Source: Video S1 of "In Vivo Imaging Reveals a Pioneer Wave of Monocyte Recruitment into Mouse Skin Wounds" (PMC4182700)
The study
The authors make a 4-mm full-thickness excisional wound in the scalp of anaesthetised mice and use intravital two-photon microscopy of the deep skin layers over the skull to study the behaviour of white blood cells during the first hours after injury.

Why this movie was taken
It films two blood cell types together in a vascular area of the wound, 120 min after wounding, in a MacBlue×Cx3cr1-gfp/+ mouse. Cyan is ECFP, driven by Csf1r regulatory sequences and bright in monocytes (a small proportion of neutrophils express it weakly). Red is a PE-conjugated anti-Ly6G antibody, injected intravenously 10 min before wounding to label neutrophils; it looks pink to magenta over the blue. Blue is second harmonic signal from collagen and bone. The caption lists no separate vessel dye. Single panel. The general methods give stacks of five planes 3 µm apart every 30 s; the printed clock (h:mm:ss) runs from 0:00:00 to 0:14:30 over 30 frames. Scale bar 30 µm.

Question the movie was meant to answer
Where are monocytes and neutrophils relative to the vascular area and surrounding matrix, does either type move, and how do the two compare over time?

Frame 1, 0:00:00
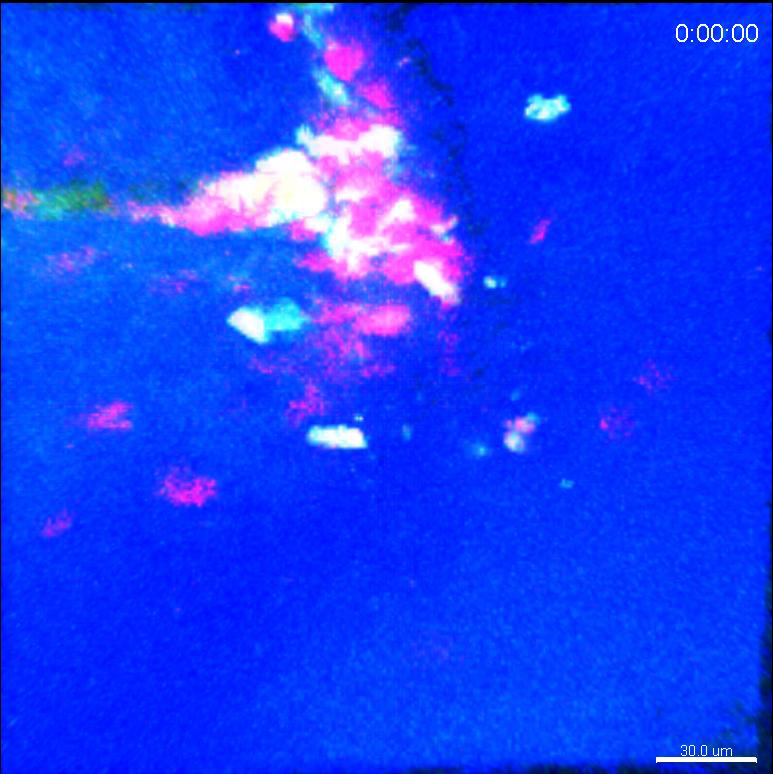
Two hours after injury, blood leukocytes have gathered in the deep scalp wound. Damaged skin normally releases signals that activate nearby venules. Circulating cells then roll, adhere through integrins and cross the wall, or escape directly where vessels have torn. In the classical sequence neutrophils arrive first and monocytes follow; this movie tests both at once, asking where each type sits and whether it moves.

Monocytes report through Csf1r-driven ECFP and neutrophils through anti-Ly6G. Because the antibody was given intravenously before wounding, labelled neutrophils were probably in the blood or reachable from it. Second harmonic signal from collagen and bone fills the rest of the field.

Both types are already present. Ly6G and ECFP signals crowd into a mass roughly 80 µm across, with narrow extensions that suggest a vessel or branch point, although no dye marks the wall, so inside and outside cannot be separated. Where both signals are bright, the cells could be overlapping, touching, or neutrophils weakly expressing ECFP; the brightest monocytes may also leak into the Ly6G channel, because even a solitary ECFP-bright cell far from any neutrophil carries some. Away from the mass, compact ECFP-bright cells, probably monocytes, lie singly or in contact within the matrix area, among fainter Ly6G patches that may be deeper neutrophils or leaked antibody. Whether any of these cells crawl cannot be judged from one frame.

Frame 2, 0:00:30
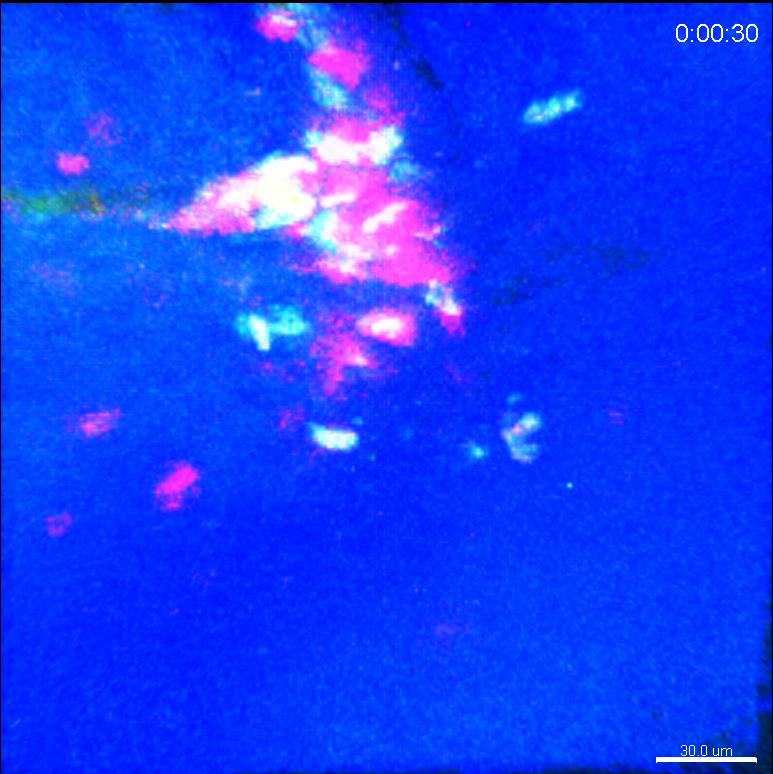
Some monocytes are already remodelling their shape, while the crowded vascular mass holds its place. The lone ECFP-bright monocyte in the matrix area beyond it stretches from a lobed body about 14 µm long to a slanted one nearly 19 µm long. One end stays put as the other advances, so this is protrusion, not yet displacement. Such extension is probably driven by actin polymerisation at the advancing end. The ECFP-bright pair below the mass and the small mixed-signal cluster also change outline, whereas a neighbouring compact monocyte barely does, so activity varies from cell to cell.

Among neutrophils, a discrete Ly6G spot appears left of the mass and one on the opposite side fades almost completely; a small ECFP body near the mass also vanishes. Such rapid turnover could mean carriage in blood or movement through the thin imaged volume, but dark gaps in the matrix signal shift too, so a change in focus or tissue position may contribute. One interval cannot show which cell type migrates more.

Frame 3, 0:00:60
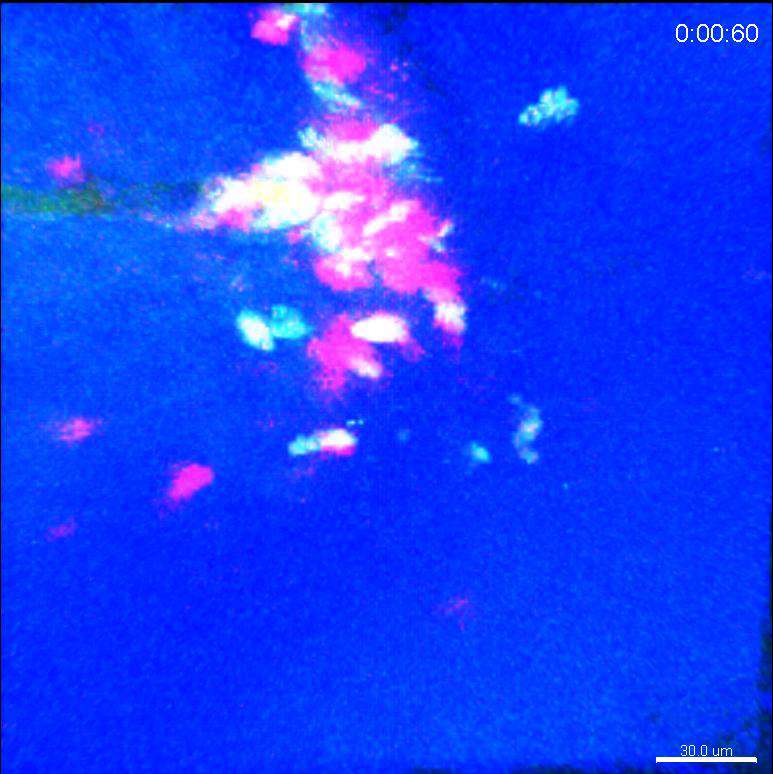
Monocytes keep reshaping without travelling, while several discrete Ly6G patches shift. The lone monocyte beyond the mass, which had stretched, keeps its length of about 19 µm and thickens at the end that advanced, while its opposite end holds its place. Cell body is therefore filling the extension, which could be a probe or the start of a step. The small mixed-signal cluster narrows from an open C to an upright body without leaving its place. The compact monocyte that had barely changed now gains a dimmer ECFP extension, or a neighbour entering focus, with Ly6G signal along its lower edge. A neutrophil may be touching it, but overlap in depth is equally possible.

Among the Ly6G patches below and left of the mass, one shifts about 6 µm outward and a brighter one about 3 µm the opposite way. Opposed directions argue against simple tissue drift, so these are probably crawling neutrophils, although fading outlines leave focus changes possible. The crowded mass stays put, its internal ECFP–Ly6G pattern rearranging and its left tip losing Ly6G signal.

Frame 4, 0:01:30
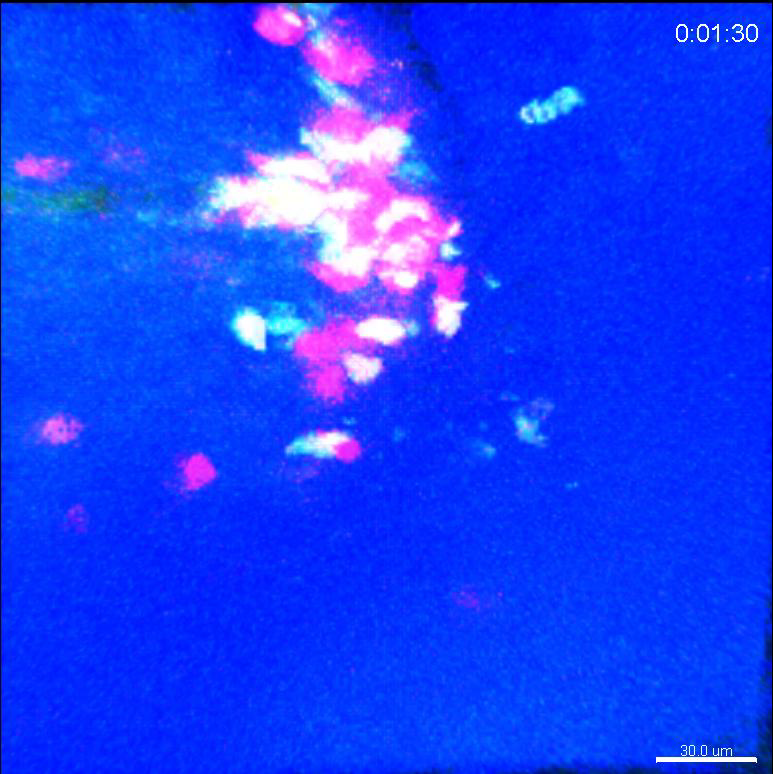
Neutrophils outside the crowded mass keep travelling while monocytes mostly reshape in place, so the two types begin to diverge. The two Ly6G patches that had shifted in opposite directions continue the same way: one moves about 5 µm farther outward, and the brighter one about 4 µm back toward the mass. A fainter patch nearby also moves inward, and another above them shifts about 7 µm outward, if it is the same cell. Repeated direction strengthens the case for crawling over focus change. These steps imply roughly 7–15 µm/min, quick enough for actively crawling neutrophils, but their differing headings show no shared target yet.

The lone monocyte narrows again while staying stretched, at about 20 µm. After a minute of extension it has not pulled its rear forward, so it still looks more like a cell probing than one crawling. On the compact monocyte, the Ly6G signal now forms a distinct rounded spot at one end, favouring a separate neutrophil in contact or overlapping in depth. The vascular mass rearranges internally but remains in place.

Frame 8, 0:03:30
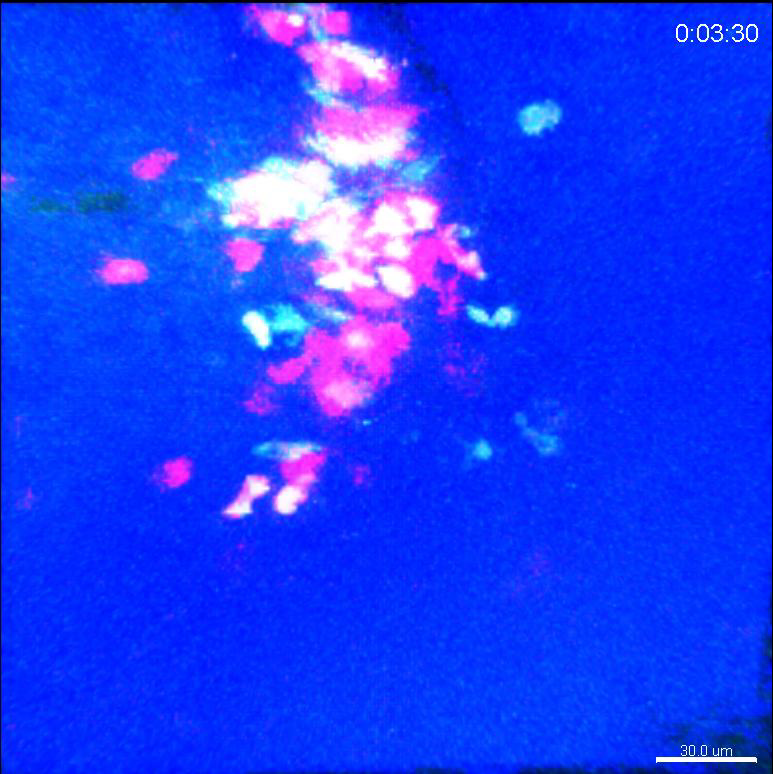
Neutrophils are now exploring the tissue around the vascular mass in several directions, and at least one monocyte also travels. A faint Ly6G patch beside the mass sharpens into a discrete elongated cell about 23 µm farther out, roughly 12 µm/min, while another moves about 10 µm inward. The bright neutrophil that had been returning toward the mass reverses: it elongates to nearly 18 µm, crawls about 6 µm outward, then rounds up, as if losing and resetting its polarity. Two outward-moving neutrophils fade or leave the field. Mixed headings suggest searching or local cues rather than one shared gradient.

An ECFP-bright cell at the mass edge separates from its Ly6G neighbours and shifts about 13 µm into the matrix area, so "reshaping in place" no longer describes every monocyte. The lone monocyte retracts to about 14 µm near its original site, so its long extension did end as a probe, and the nearby pair stays put.

The Ly6G spot on the compact monocyte separates and fades, favouring a passing neutrophil. Two Ly6G-positive bodies with overlapping ECFP appear beside it, and Ly6G signal expands below the mass; arrival or entry into the imaged depth could explain both.

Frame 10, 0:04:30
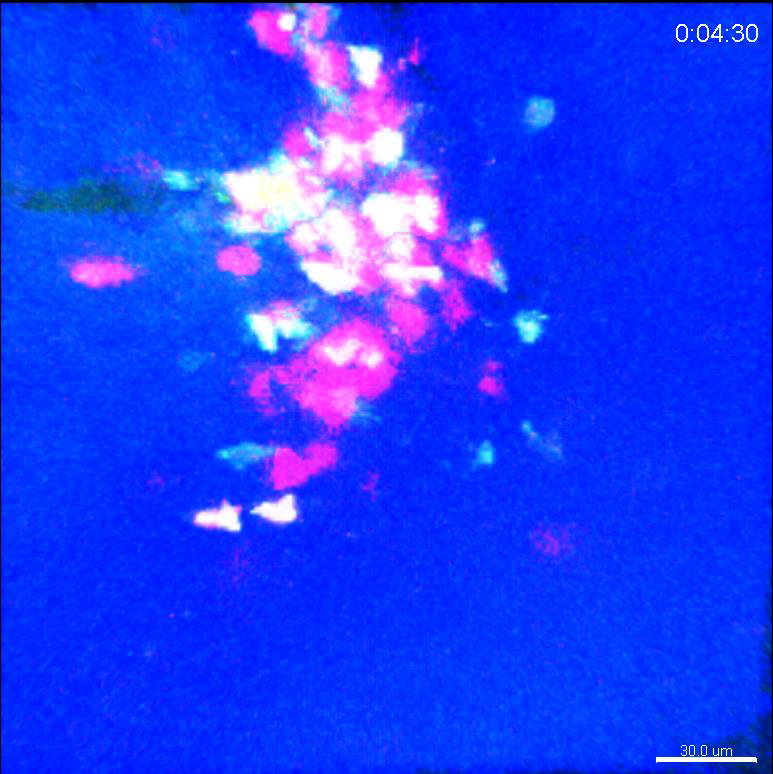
Several monocytes are now travelling as well as reshaping, at speeds close to the neutrophils', so the early contrast between the two types weakens. The monocyte that left the mass edge goes about 12 µm farther into the matrix area, contracting from a bent, stretched form into a compact body, as if pulling its rear up behind an advanced front. Below the mass, an elongated ECFP-bright cell slides about 10 µm clear of overlapping Ly6G signal. The lone monocyte just rounds up in place.

The two double-positive bodies move outward the same way, about 10 and 5 µm, becoming wedge-shaped with tips forward. Both signals travel together, which fits neutrophils with weak ECFP, but in the leading body ECFP brightens by about a third while Ly6G stays level. A monocyte and a neutrophil moving in contact, or an ECFP cell rising into the imaged depth, could do the same. Another neutrophil crawls about 7 µm, then pauses and elongates, suggesting stop-and-go motility.

Two neutrophils nearly fade out and an ECFP body appears beside the mass; the dark matrix gap there widens too, so focus change may contribute.

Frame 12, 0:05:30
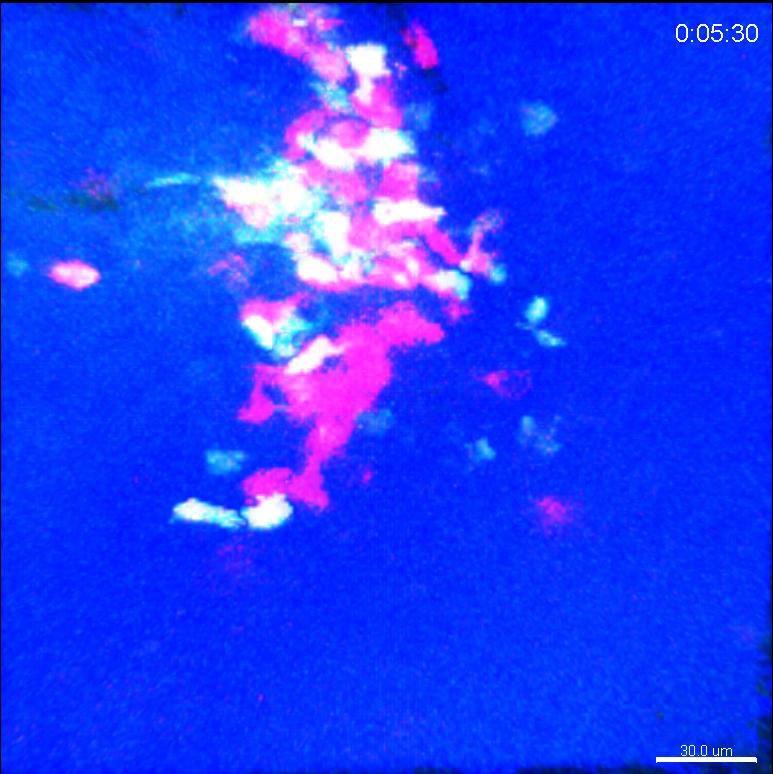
Neutrophils below the vascular mass are now linking into a column. Two Ly6G-bright patches that lay apart from the lower group become continuous with it through a strand over about a minute, probably as neighbouring cells elongate and close the gap. Streaming along a shared path or vessel could explain this, as could cells entering the imaged depth. On the flank beside the dark matrix gap, the isolated neutrophil crawls about 8 µm farther out and becomes more compact, whereas another near the mass fades almost in place.

Monocytes differ again. The one below the mass moves about 7 µm farther and shortens. The one that left the mass edge stops advancing and becomes two ECFP lobes about 10 µm apart, either a stretched cell or two cells separating. The lone monocyte hardly moves.

Cell identity is becoming less certain. The leading pair slows, one stretching to about 20 µm, the other rounding, and in the stretched one Ly6G falls by a third until ECFP dominates. The isolated neutrophil meanwhile gains ECFP within its own outline, more than threefold. A neutrophil overlapping a monocyte at a different depth, or carrying ECFP itself, would fit both. The nearby dark matrix gap shrinks, so focus may also have shifted.

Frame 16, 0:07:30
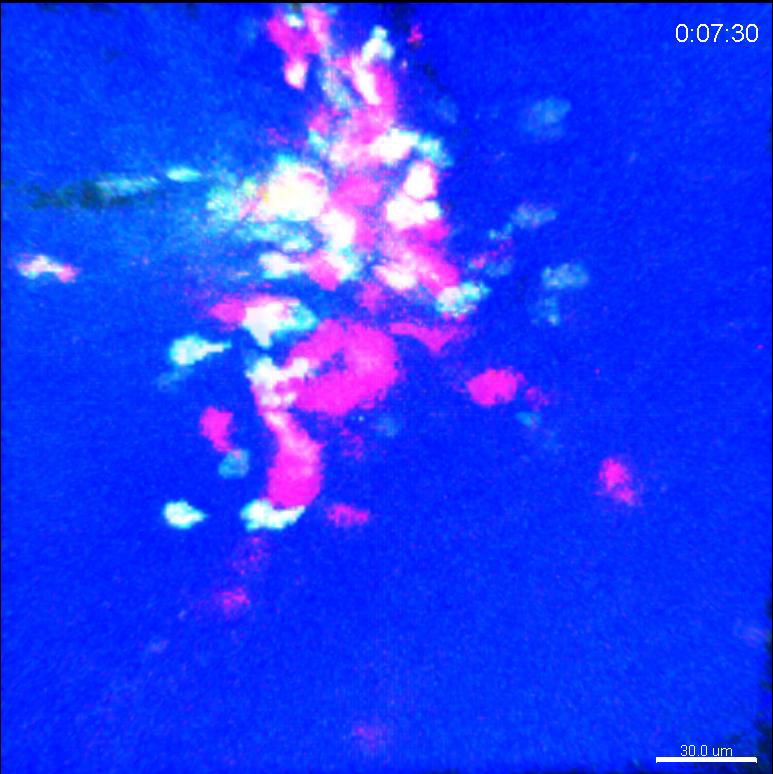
The column of neutrophils below the vascular mass breaks up, and cells disperse from it, weakening my idea of sustained streaming. Its Ly6G signal resolves into a rounded cluster and a lower elongated body, with ECFP-bright cells strung along the outer edge between them. A neutrophil separates from its left edge, about 13 µm from where a projection had extended, and another emerges near its opposite end and crawls roughly 14 µm outward in a minute. Farther out on that side a different isolated neutrophil stretches, contracts and advances about 20 µm, consistent with protrusion followed by rear retraction.

Monocytes move as well. One appears beside the mass and travels about 9 µm outward, trailing a narrow tail, while the matrix pair shifts about 10 µm together. The lone monocyte is met by a second ECFP cell arriving from the mass side, and for a time they form one body about 19 µm long. The isolated cell that had gained ECFP also touches an ECFP cell coming from the opposite direction. In the leading pair, Ly6G falls to the faint level seen in ordinary monocytes, and one pulls in its rear and separates.

At the mass tip, an ECFP-positive strand lengthens to about 30 µm toward the dark matrix gap, then shortens and splits. It may be monocytes squeezing along a narrow channel, possibly a vessel, though focus could contribute.

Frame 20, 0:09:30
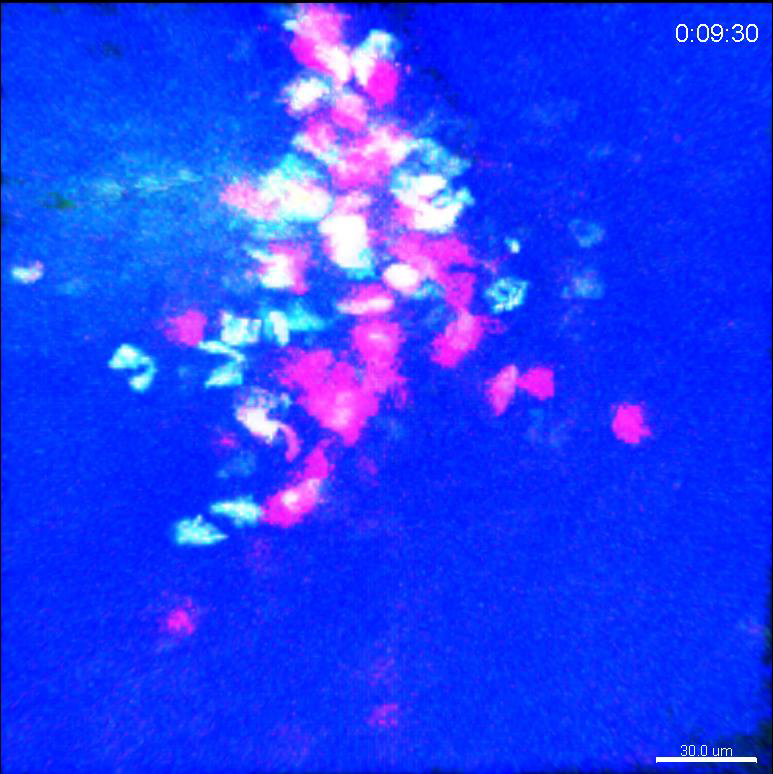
Monocytes are now leaving the vascular mass on both sides, about as fast as the neutrophils. The tailed monocyte pulls in its rear, stretches, then bends into a two-lobed hook, travelling about 18 µm in two minutes. That sequence fits amoeboid crawling, probably with actin pushing the front and myosin retracting the rear. A second ECFP-bright cell slips out behind it. On the opposite side one monocyte moves about 14 µm outward, and a dimmer ECFP cell beyond it about 16 µm. The lone monocyte and its neighbour part again and both fade nearly to background, probably leaving the imaged depth.

Below the mass, a neutrophil crawls about 13 µm outward but slows, with a paler Ly6G-positive body now close behind it. The isolated one beyond covers about 18 µm, now sideways to the mass, and the ring-like Ly6G aggregate loosens into lobes. Most tracked cells move outward, so the mass may be their exit site, although crossing a vessel wall remains unseen.

At the dark gap, the ECFP bodies thin into faint parallel streaks within haze, so monocytes squeezing along a channel looks less certain; out-of-focus cells may contribute.

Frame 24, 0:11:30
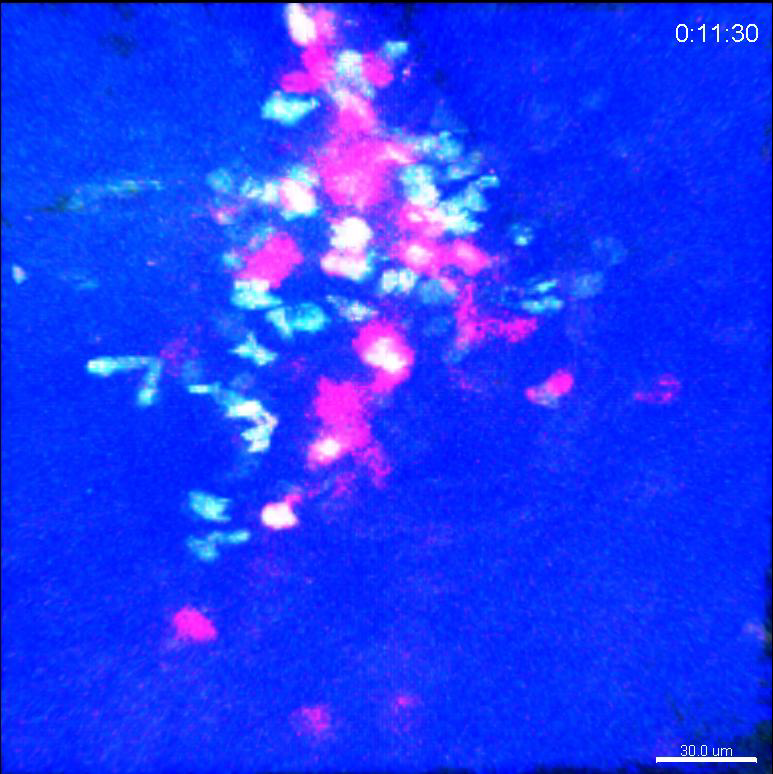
The monocytes and neutrophils are partly sorting out of the crowded mass: its axis stays rich in Ly6G, while more separate ECFP-bright monocytes line its flanks. On one flank their leading edge spreads about 8 µm outward, and a monocyte beyond it advances about 11 µm. The hooked monocyte keeps its rear in place and pushes a slender arm about 6 µm outward, probably testing a path through the matrix. The lower pair mostly rearranges locally.

Neutrophils move at similar speeds. The isolated one covers about 10 µm in the first minute, then slows and thins to a faint broken outline, probably leaving the imaged depth. Nearby, a paler Ly6G-positive cell catches up with its brighter partner. Below the mass, an elongated neutrophil withdraws its tail and rounds up.

At the dark gap the haze clears, but a thin ECFP streak persists nearly in place. This fits a stationary elongated cell or structure better than the monocyte traffic I suggested.

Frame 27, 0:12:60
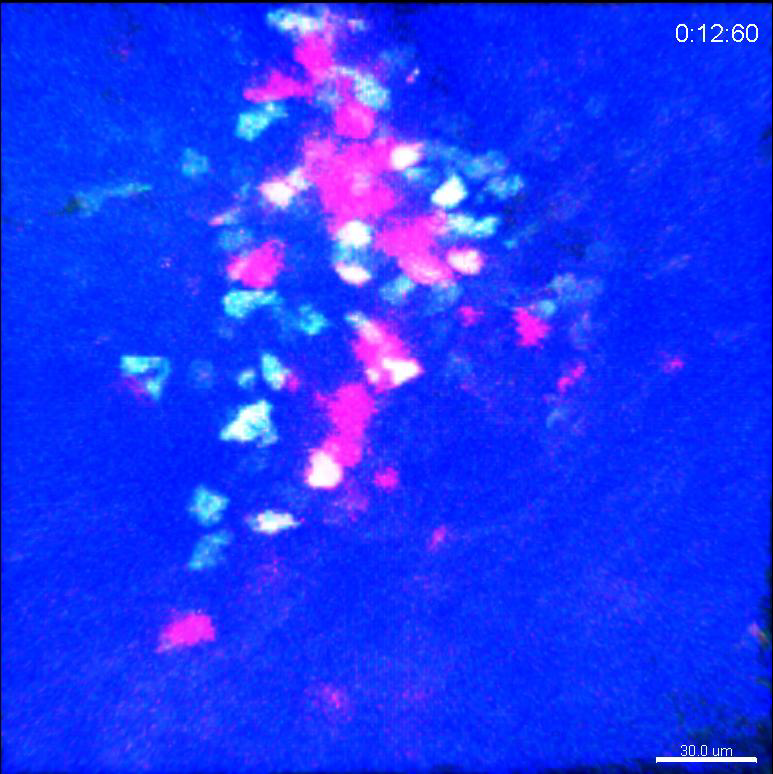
The monocytes outside the vascular mass now mostly contract, while others keep creeping outward on its flank. The hooked monocyte withdraws its slender arm by about 9 µm and folds into a compact triangular body, so that arm was a probe that failed to become a forward step. The ragged ECFP-bright cell inward of it also rounds up, and the lower pair stays put. Along the mass, two monocytes advance about 9 µm outward in 90 s, and the crowded opposite flank resolves into separate cells.

Neutrophils are equally varied. A branched one gathers into a compact body at its outer end, as if retracting its rear, and the isolated one drifts about 9 µm while shrinking, probably leaving the imaged depth. The paler cell I described as Ly6G-positive now separates as a faint ECFP body, so part of its Ly6G signal may have come from the neutrophil touching or overlapping it. The axis remains Ly6G-rich, and the ECFP streak at the dark gap still stays in place.

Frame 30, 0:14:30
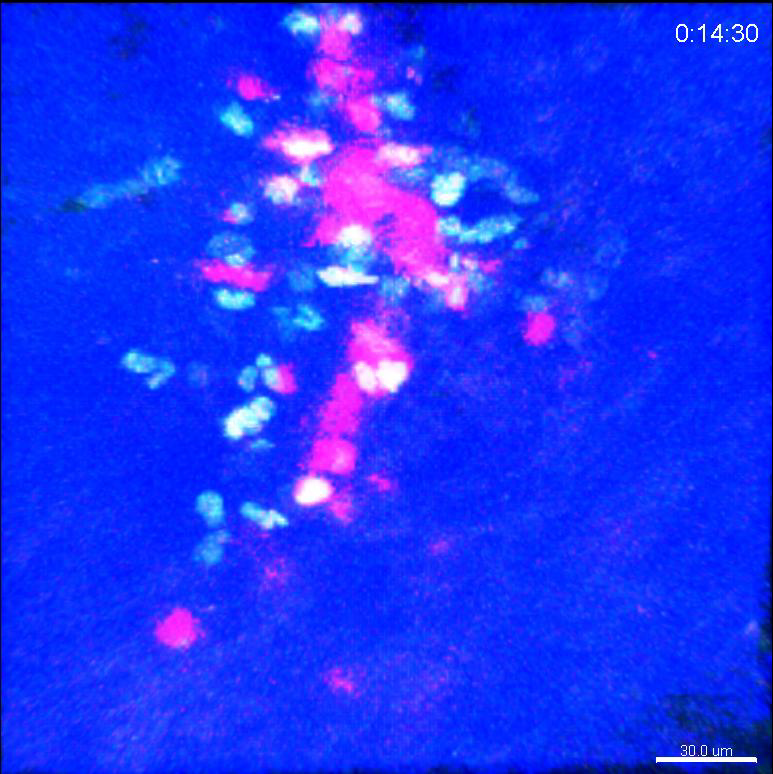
Some cells of both types are still moving away from the vascular axis as the movie ends, while others stay put. A neutrophil at the mass edge draws in its stretched body and shifts about 7 µm outward, while the neighbouring monocyte moves about 5 µm the same way. Another neutrophil stretches to more than 20 µm, while two others round up. In contrast, a neutrophil out in the matrix below the mass has shifted only about 5 µm since 0:09:00, changing shape but hardly crawling, so not every neutrophil outside the mass is migrating.

Another monocyte advances about 9 µm and meets the ECFP streak at the dark gap, so my stationary-structure reading is less secure: monocytes may use that track, though overlap in depth could look the same. The hooked monocyte reopens from its triangular form into a bent, two-lobed body without leaving its site.

The Ly6G-rich axis becomes more continuous and the lower column links up again, consistent with neutrophils packed along a vessel or perivascular path. Over 14.5 min, monocytes and neutrophils thus share the area and show similar stop-and-go motility, with no evident common target. Without a wall marker, the movie cannot show who has extravasated.

